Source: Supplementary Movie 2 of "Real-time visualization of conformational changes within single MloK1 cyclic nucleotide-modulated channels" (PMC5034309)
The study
The authors use HS-AFM to image single MloK1 channels, cyclic nucleotide-modulated channels from the bacterium Mesorhizobium loti, and test how their surface depends on the ligand cAMP. Each channel is a tetramer with four cyclic nucleotide-binding domains (CNBDs).

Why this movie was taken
It follows channels at a cAMP concentration below the reported affinity (about 80 nM). Purified wild-type channels were packed into two-dimensional crystals in lipid membrane with cAMP, adsorbed on mica, and the buffer was changed to 10 nM cAMP. There is no label: colour reports height, from dark (low) to white (high), with a full scale of 3 nm. The three panels, left to right, are labelled 30, 60 and 90 min of incubation; the text describes re-imaging the same patch. The panels play side by side, and the labels are incubation times, not a running clock. Imaging was at 700 ms per frame. Each panel is 150 x 100 nm.

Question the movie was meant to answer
What do the heights of individual channels do from frame to frame in low cAMP, and how do the three incubation times compare?

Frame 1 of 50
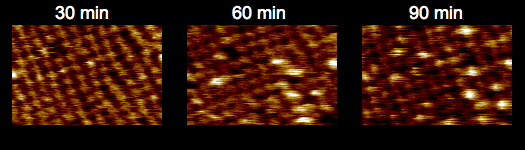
MloK1 is a tetrameric, potassium-selective channel. Each subunit contributes to a transmembrane pore and carries a cytoplasmic cyclic nucleotide-binding domain (CNBD), and cAMP binding to the CNBDs favours opening. The CNBDs form the surface scanned here, so height reports how far they stand above the membrane. Earlier structural and AFM work reads compact CNBDs close to the membrane as cAMP-bound and extended ones as ligand-free, and finds a range of CNBD heights even in crystals grown with cAMP (PMC6461647). At 10 nM, well below the roughly 80 nM affinity, simple binding predicts only about one site in nine occupied at equilibrium, so the crystal should lose most of its cAMP.

After 30 min, most channels still share a similar height in regular lattice rows, as expected if many CNBDs remain liganded or compact. At 60 min, scattered channels stand well above their neighbours, the rows are harder to follow, and a pit roughly one channel wide lies next to a small raised channel, probably a missing, displaced or collapsed channel. At 90 min, tall protrusions about the size of one channel rise from a lower, irregular surface, so neighbours in the same membrane differ in state. The tall ones have probably lost cAMP from some or all subunits, though binding itself is not visible and tip disturbance could contribute. One frame cannot show whether these heights are stable or whether channels switch; that needs the following frames.

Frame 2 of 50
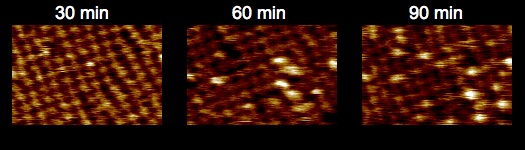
Individual channels change height within one 700 ms scan while their neighbours hold, so the tall state is not simply a permanent end point of losing cAMP. At 90 min, the tall channel near the top edge falls to about the level of the surrounding surface, while one near the lower border on the right climbs from partial to full height, and the central and right-edge ones stay tall. At 60 min, one channel rises inside the tall cluster and one at the lower border drops. The 30 min lattice barely changes, which fits most of its CNBDs still being held compact by cAMP.

A drop could mean that a CNBD rebound cAMP. At 10 nM, though, each site should wait seconds or longer for a ligand, so a loosely held, ligand-free domain flexing up and down is at least as likely. Tip contact could also push such a domain down. Whether these new heights last needs later frames.

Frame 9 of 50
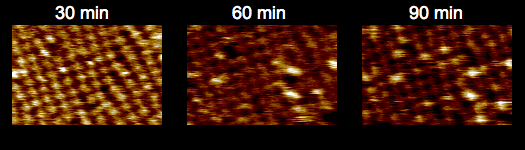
MloK1 channels show two kinds of height behaviour over these roughly 5 s: some keep their height for many scans, others switch. At 60 min, one channel in the central tall cluster shrinks to a streak, then drops to the surrounding level within two scans and stays low, while two neighbours stay tall throughout. Another at the cluster's upper edge fades only in the last scans. At 90 min, several tall channels persist, but one left of centre sinks late. One at the lower border peaks in the first scan of the interval, then falls to the surface in the next and stays there for all six remaining scans.

Drops lasting seconds argue against fast flexing alone. They could reflect cAMP rebinding: with up to four empty sites per channel, the wait for a first ligand would be shorter than for one site. A slow, ligand-free rearrangement or tip contact remains possible.

At 30 min the lattice stays ordered, yet one channel repeatedly rises and falls, so a few CNBDs may already be loosened. The late rise of that whole lattice is probably a height-offset shift, since it affects all channels together.

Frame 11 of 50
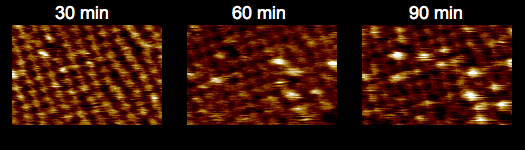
MloK1 channels can rise again soon after dropping, so the low level is no more an end point than the tall one. At 60 min, the channel at the upper edge of the tall cluster, which had just faded, climbs back over two scans (about 1.4 s), while the channel beside it loses some height. A third, lower in the cluster, rises for one scan and is already shrinking to a streak in the next. At 90 min, the channel left of centre that had just sunk regains height over the same two scans, and one upper-left channel is faint for a scan and then stands clearly tall, while several on the right stay tall throughout.

A quick return fits ligand-free CNBDs flexing, but brief cAMP binding and release remains possible, since the affinity alone does not fix how long cAMP stays bound. The opposite moves of the two neighbours may be coincidence; one pair cannot show coupling.

At 30 min the whole lattice sinks back together with its rows intact, which supports the height-offset reading. Its few tall channels mostly persist.

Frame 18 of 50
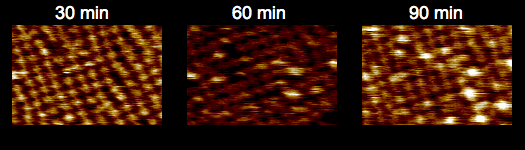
MloK1 channels change height on very different timescales over these roughly 5 s. At 90 min, a channel at the lower border that had stayed at surface level for seconds climbs over several scans until it is one of the tall ones, as if its CNBDs loosened in steps; progressive loss of cAMP from its subunits would do this, but binding is not visible. One right-hand channel meanwhile drops early and stays lower, while two taller neighbours hold. At 60 min, two channels in the tall cluster stay raised throughout, while the one at its upper edge loses height gradually and remains weaker. The channel seen as a streak fills out for a few scans, then shrinks again, and one at the left edge rises and stays up.

Streaks suggest that some channels change height while the tip crosses them, within tens of milliseconds. That favours loose, ligand-free CNBDs flexing or being pushed by the tip; the slow climb and longer dwells could reflect different cAMP occupancy, which height alone cannot show.

At 30 min the lattice holds. A raised channel at the left edge stays up and an upper-left one stays up in most scans, while one nearer the centre sinks late. The final whole-panel dimming at 60 min and brightening at 90 min are probably height offsets, not mass switching.

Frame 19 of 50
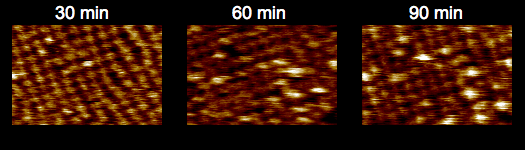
A single MloK1 channel at 60 min passes from flickering to fully raised within one scan. On the right of the tall cluster, it was last seen broken into alternating high and low lines, as if its CNBDs moved while the tip crossed them; now it stands continuously tall, more clearly than its neighbours gained height. Loose, probably ligand-free domains may have settled briefly in an extended arrangement. Losing a last cAMP could also stabilise that state, and one scan cannot separate these or rule out less tip disturbance.

The other tall channels of the cluster also look higher, but the surface between them rises too, so much of that gain is probably offset. At 90 min the surface falls back while the main right-hand channels stay tall. These whole-panel reversals within one scan support the earlier offset reading over mass switching.

At 30 min, two separate channels now stand above an otherwise intact lattice, so sporadic rises still occur among mostly compact CNBDs.

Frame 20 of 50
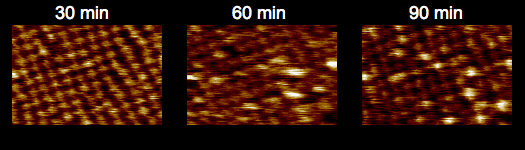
Neighbouring MloK1 channels at 90 min change height in opposite directions within one 700 ms scan. Left of centre, the tallest channel loses height but stays raised, and one to its upper right sinks toward the surface. A channel just below and to the right climbs from a faint bump to clearly tall. Other channels nearby keep their positions, so this is not the patch drifting. Opposite moves also rule out a height offset for these three, and independent switching explains them without coupling; in earlier work MloK1 is reported to behave non-cooperatively (PMC3438399).

The partial drop suggests that height is not strictly two-level: perhaps only some of a channel's four CNBDs settled, through flexing or cAMP rebinding. Its earlier peak was smeared along the scan lines, so tip disturbance may have exaggerated it.

At 60 min, the two main cluster channels stay tall, and channels at both side edges stand higher. The channel right of the cluster that had just become fully tall breaks into bands and loses part of its height, so that rise was brief. At 30 min, the two raised channels have mostly rejoined an ordered lattice.

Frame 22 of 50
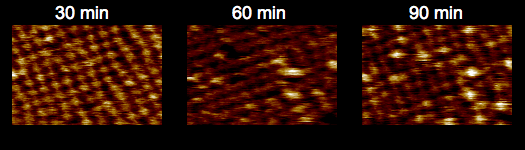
MloK1 channels at 90 min show that the tall state can be very brief. The channel that had just climbed below and right of the tallest one shrinks to a streak in the next scan and is back at surface level in the one after, so it stood fully tall for only about one scan (700 ms). Its upper-left neighbour peaks again as it falls, then drops to a smeared, partial height, while a third channel further left rises in the second scan. Repeated reversals at one site favour loose, ligand-free CNBDs flexing over separate rounds of cAMP binding and release, though tip contact could add to them.

At 60 min, the two main cluster channels stay tall. The channel at their upper edge thins to a streak and fills out again, and one between them rises for a single scan. The surface sinks as a whole, probably by offset.

At 30 min, brief single-channel rises continue within intact rows, so most CNBDs there still look compact.

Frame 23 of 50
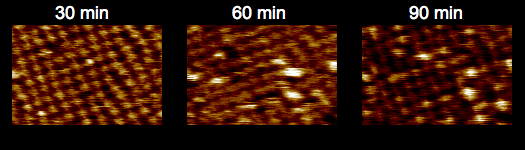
MloK1 channels at 60 min keep switching individually beneath a height shift shared by the whole patch. The surface and most tall channels rise together, probably by offset, so those gains say little about the CNBDs. Against that rise, a small raised channel just below and left of the tall one in the left half sinks to the surface, a real loss of height. The left-edge channel and one near the lower border break into alternating high and low lines, as if loose, probably ligand-free domains moved or were pushed during the tip's passage.

At 90 min the surface falls instead. The channel left at a smeared, partial height nevertheless stands clearly tall again, while its left neighbour, which had been rising, drops. Such a quick return favours flexing over cAMP leaving and rebinding, but does not exclude it. Two right-hand channels stay tall.

At 30 min two channels rise while others settle within intact rows, so most CNBDs there still look compact.

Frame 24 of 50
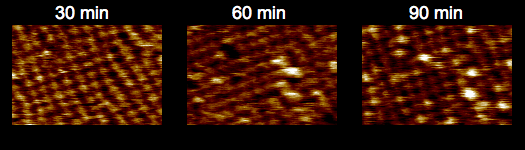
MloK1 channels at 60 min switch in both directions over this scan, beneath a fall shared by the whole patch that is probably offset again. The left-edge channel that had been flickering sinks almost to the surface, a raised streak near the lower border vanishes, and the lower main cluster channel weakens. Against that fall, the channel between the two main ones gains height, and so does one to the right of the cluster, so this is not a general settling of CNBDs. The small raised channel beside the pit also loses height, while the pit itself stays where it was, which fits a fixed vacancy or collapsed channel better than a domain flexing.

At 90 min the channel left of centre that had just recovered stays tall and fills out, so this rise outlasts one scan. Many fainter neighbours brighten slightly with the surface, which fits offset rather than switching. One tall channel near the lower border loses height against that trend.

At 30 min the two raised channels have settled into intact rows, again brief excursions.

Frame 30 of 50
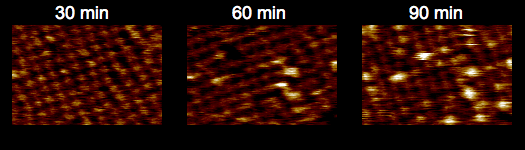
MloK1 channels at 90 min can stay tall for seconds, and the channel left of centre now does so for every scan of this roughly 4 s interval, though its frayed outline suggests its raised CNBDs remain mobile. To its lower left, another channel flickers at partial height, edges up over a few scans and then makes most of its rise in the last one. Some of its subunits may already have been loose before the others followed, but tip averaging of a flickering domain would look similar. An upper-left channel flares for only one scan, and one at the top edge ends as separate high lines, so slow and fast behaviour coexist.

At 60 min, the pit is unchanged, again unlike a downward flex; a displaced, collapsed or missing channel fits better. The left-edge channel re-rises within about two scans, and one between the two main cluster channels lifts and stays up for the last three.

At 30 min, the rows stay intact; their final dimming together is probably offset.

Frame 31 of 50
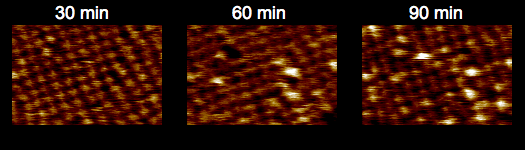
MloK1 channels at 90 min can lose in one scan the height they have only just gained. The channel that had risen to full height, to the lower left of the long-lived tall one, falls nearly to the surface within 700 ms, and the top-edge channel last seen as separate high lines is gone. If several of its subunits were extended, they settled almost together. That is easier to explain by loose CNBDs collapsing as a group, or being pushed down by the tip, than by several cAMP molecules rebinding within one scan at 10 nM. The main right-hand channels stay tall.

At 60 min the surface rises, probably by offset, yet the channel between the two main cluster channels weakens to broken lines and the left-edge one drops, so both losses are real. The upper main channel changes from banded to continuously tall, perhaps because its domains were steadier during this pass, though offset contributes. The pit persists.

At 30 min the rows stay intact.

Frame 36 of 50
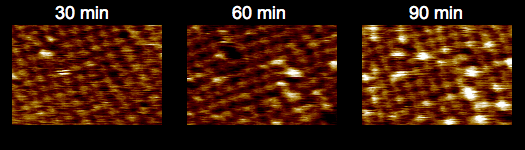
MloK1 channels at 90 min keep distinct height behaviours even when they sit close together. The channel that had collapsed, to the lower left of the long-lived tall one, stands tall again two scans later (about 1.4 s), loses that height over the next two scans and ends as a smear. This return supports loose, probably ligand-free CNBDs that extend and settle repeatedly, although brief cAMP binding or tip contact could contribute. Meanwhile, two right-hand channels stay tall in every scan, and the one left of centre dips but never drops out. The final rise of the surface and tall channels together is probably offset.

At 60 min, the upper main channel breaks into bands for one scan and then recovers, while the channel between the two main ones flickers. The pit persists, still favouring a displaced or missing channel.

At 30 min, an upper-left channel rises over the last two scans and another appears only as a streak. The rows blur at the end, too quickly and uniformly for ligand loss, so probably through poorer tip tracking.

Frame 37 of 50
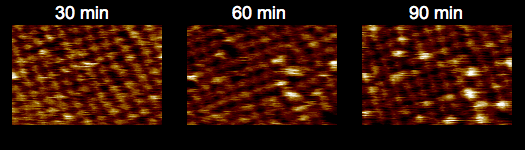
MloK1 channels at 30 min show that their ordered CNBD layer survived the blur of the previous scan: the rows are partly clear again within 700 ms, although those toward the lower left remain smeared. Lost cAMP is unlikely to be replaced across a patch that fast at 10 nM, so the partial return supports the poor-tracking reading. The upper-left channel that had risen for two scans dips but still shows above its neighbours. The earlier streak is gone and another appears to its upper right, so brief excursions, or tip-induced ones, move between channels.

At 90 min the surface and most tall channels fall together, reversing the previous rise and again pointing to offset. The two main right-hand channels remain far above the lowered surface, so their raised state does not depend on that shift. The flickering lower-left channel fades to a weak bump, but offset accounts for part of that loss.

At 60 min, the upper main channel weakens to bands again while the lower one stays raised, consistent with mobile CNBDs. The pit persists.

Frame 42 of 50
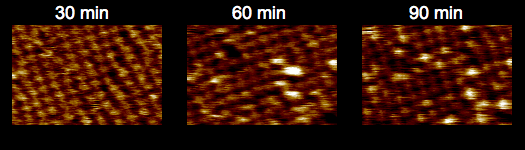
A single MloK1 channel at 30 min stays raised for seconds among compact neighbours, then collapses. The upper-left channel remains above the lattice for about 3 s, peaks over two scans, appears as two lobes in the second of them, and falls to a thin streak within the next 700 ms. The lobes may be CNBDs standing at different heights, or one that moved as the tip passed. So some channels already have loose, possibly partly ligand-free domains at 30 min. The rows blurred toward the lower left regain their contrast over the first three scans, so most channels there had stayed compact.

At 60 min, the upper main channel recovers from bands within one scan and stays tall beside the lower one, while the channel between them drops and returns repeatedly. The pit persists.

At 90 min, the long-lived channel left of centre breaks up and weakens, then partly recovers, and an upper-left one flickers and sinks. The two main right-hand channels stay raised, so different dwell times still coexist; tip contact could contribute to the short ones.

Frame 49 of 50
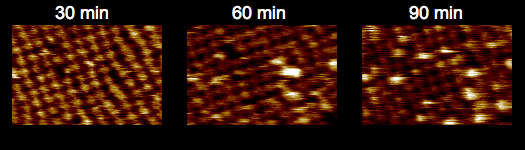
MloK1 channels at 90 min still combine seconds-long tall states with rapid switching near the end of the movie. The two main right-hand channels stay raised for all of these roughly 5 s. The one left of centre repeatedly peaks and weakens, thinning to a streak at times, so its CNBDs remain mobile without fully settling. Its lower-left neighbour fluctuates at partial height, then rises over the last two scans to stand clearly tall, another reversal that favours loose, probably ligand-free domains, though tip contact remains possible.

At 60 min, the upper main channel stays tall throughout and the lower one stays raised but weaker. The channel between them varies and ends near the surface. The left-edge channel peaks for one scan only. The pit persists throughout.

At 30 min, after the upper-left channel's collapse, a tall bump appears there for one scan, about 7 nm to one side of the earlier one. Another part of the same tetramer may have risen, though a shifted channel or tip drag would look similar. One near the centre rises modestly in several scans. The whole-lattice brightening early on reverses within one scan, so it is probably offset. Rows stay intact, with no spreading loss of compact CNBDs.

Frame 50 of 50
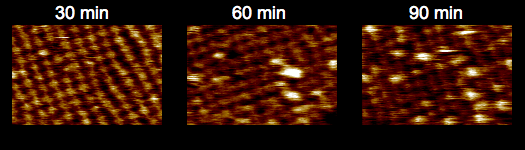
MloK1 channels at 90 min are still switching individually as the movie ends, so this patch has not settled into one height state. A channel near the top edge rises for only a few scan lines, as if its CNBDs extended and dropped during the tip's passage. Just right of the long-lived channel left of centre, another is cut off as a thin streak at almost the same line in both scans. Random flexing need not repeat that position, so tip contact, or one raised part of the channel, becomes more likely there. The lower-left neighbour loses part of its height, so its latest tall state was brief, while the two main right-hand channels stay raised.

At 60 min both main cluster channels remain tall. At 30 min a streak and one small raised channel interrupt otherwise intact rows.

Across the panels, raised channels are rarer and mostly briefer at 30 min than later, consistent with gradual cAMP loss leaving more CNBDs loose. Height alone cannot count bound ligands.

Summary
MloK1 channels carry cytoplasmic CNBDs that earlier work reads as compact with cAMP and extended without it (PMC6461647). At 10 nM, simple binding predicts about one site in nine occupied, so ligand should leave.

Each panel covers about 35 s. At 30 min, ordered rows persist apart from about four blurred scans near 24–27 s, with scattered excursions; one upper-left channel was raised in most early scans and again at about 24–28 s, then collapsed. At 60 min, two main cluster channels were raised in nearly every scan, while neighbours switched within one or two scans. At 90 min, about seven channels stayed raised throughout, while others rose and fell within 0.7–1.4 s, some becoming streaks as the tip crossed. One lower-border channel was low for several seconds, climbed, and then stayed raised. Switching continued to the end.

Loose, probably ligand-free CNBDs flexing explains this best. cAMP rebinding and tip contact remain possible. Whole-panel brightness changes, reversing within scans, are probably height offsets.

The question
Largely answered for heights, not for ligand. Individual channels fluctuate reversibly: neighbours moved oppositely at 90 min in frames 19–20, and one channel rose and fell within about 1.4 s in frames 20–22. At most switching sites, one scan's height barely predicts the next, so many changes are faster than about 0.7 s; a few states last the whole movie. Counted at one brightness cut above the surface, raised bumps average about 4 per scan at 30 min, 8 at 60 and 15 at 90. The 60 min image is more smeared, so the step from 60 to 90 min is less secure. In the paper's companion movie at 100 µM cAMP, the height distribution keeps the same moderate skew at all three times, whereas here it roughly doubles after 30 min. That points to low cAMP rather than scanning or time alone, but heights still cannot be assigned to ligand number.

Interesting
Tall states recur at the same sites. The 60 and 90 min average maps match strongly (correlation 0.70, against at most 0.13 when one is flipped), and 30 min matches both more weakly (about 0.4). So certain channels seem persistently looser, through ligand loss, packing or damage. Restoring saturating cAMP would tell which.

Switching looks independent. Fluctuating neighbours at 60 and 90 min show almost no height correlation, which suits a channel reported to be non-cooperative (PMC3438399). The clustering of tall channels on one side is marked only at 60 min, so spreading loosening has little support. Confidence is moderate; test more patches.

A pit at 60 min is present from the first scan to the last, beside a small raised channel, and the same place is already among the lowest at 30 min. It is probably a vacancy or collapsed channel that predates the movie. Confidence is low. Compare dwell times beside vacancies, at varied tip force.

The change over tens of minutes is slow for an 80 nM site, which should probably exchange ligand in seconds to minutes. Residual cAMP washing out slowly is one guess; measure it directly.

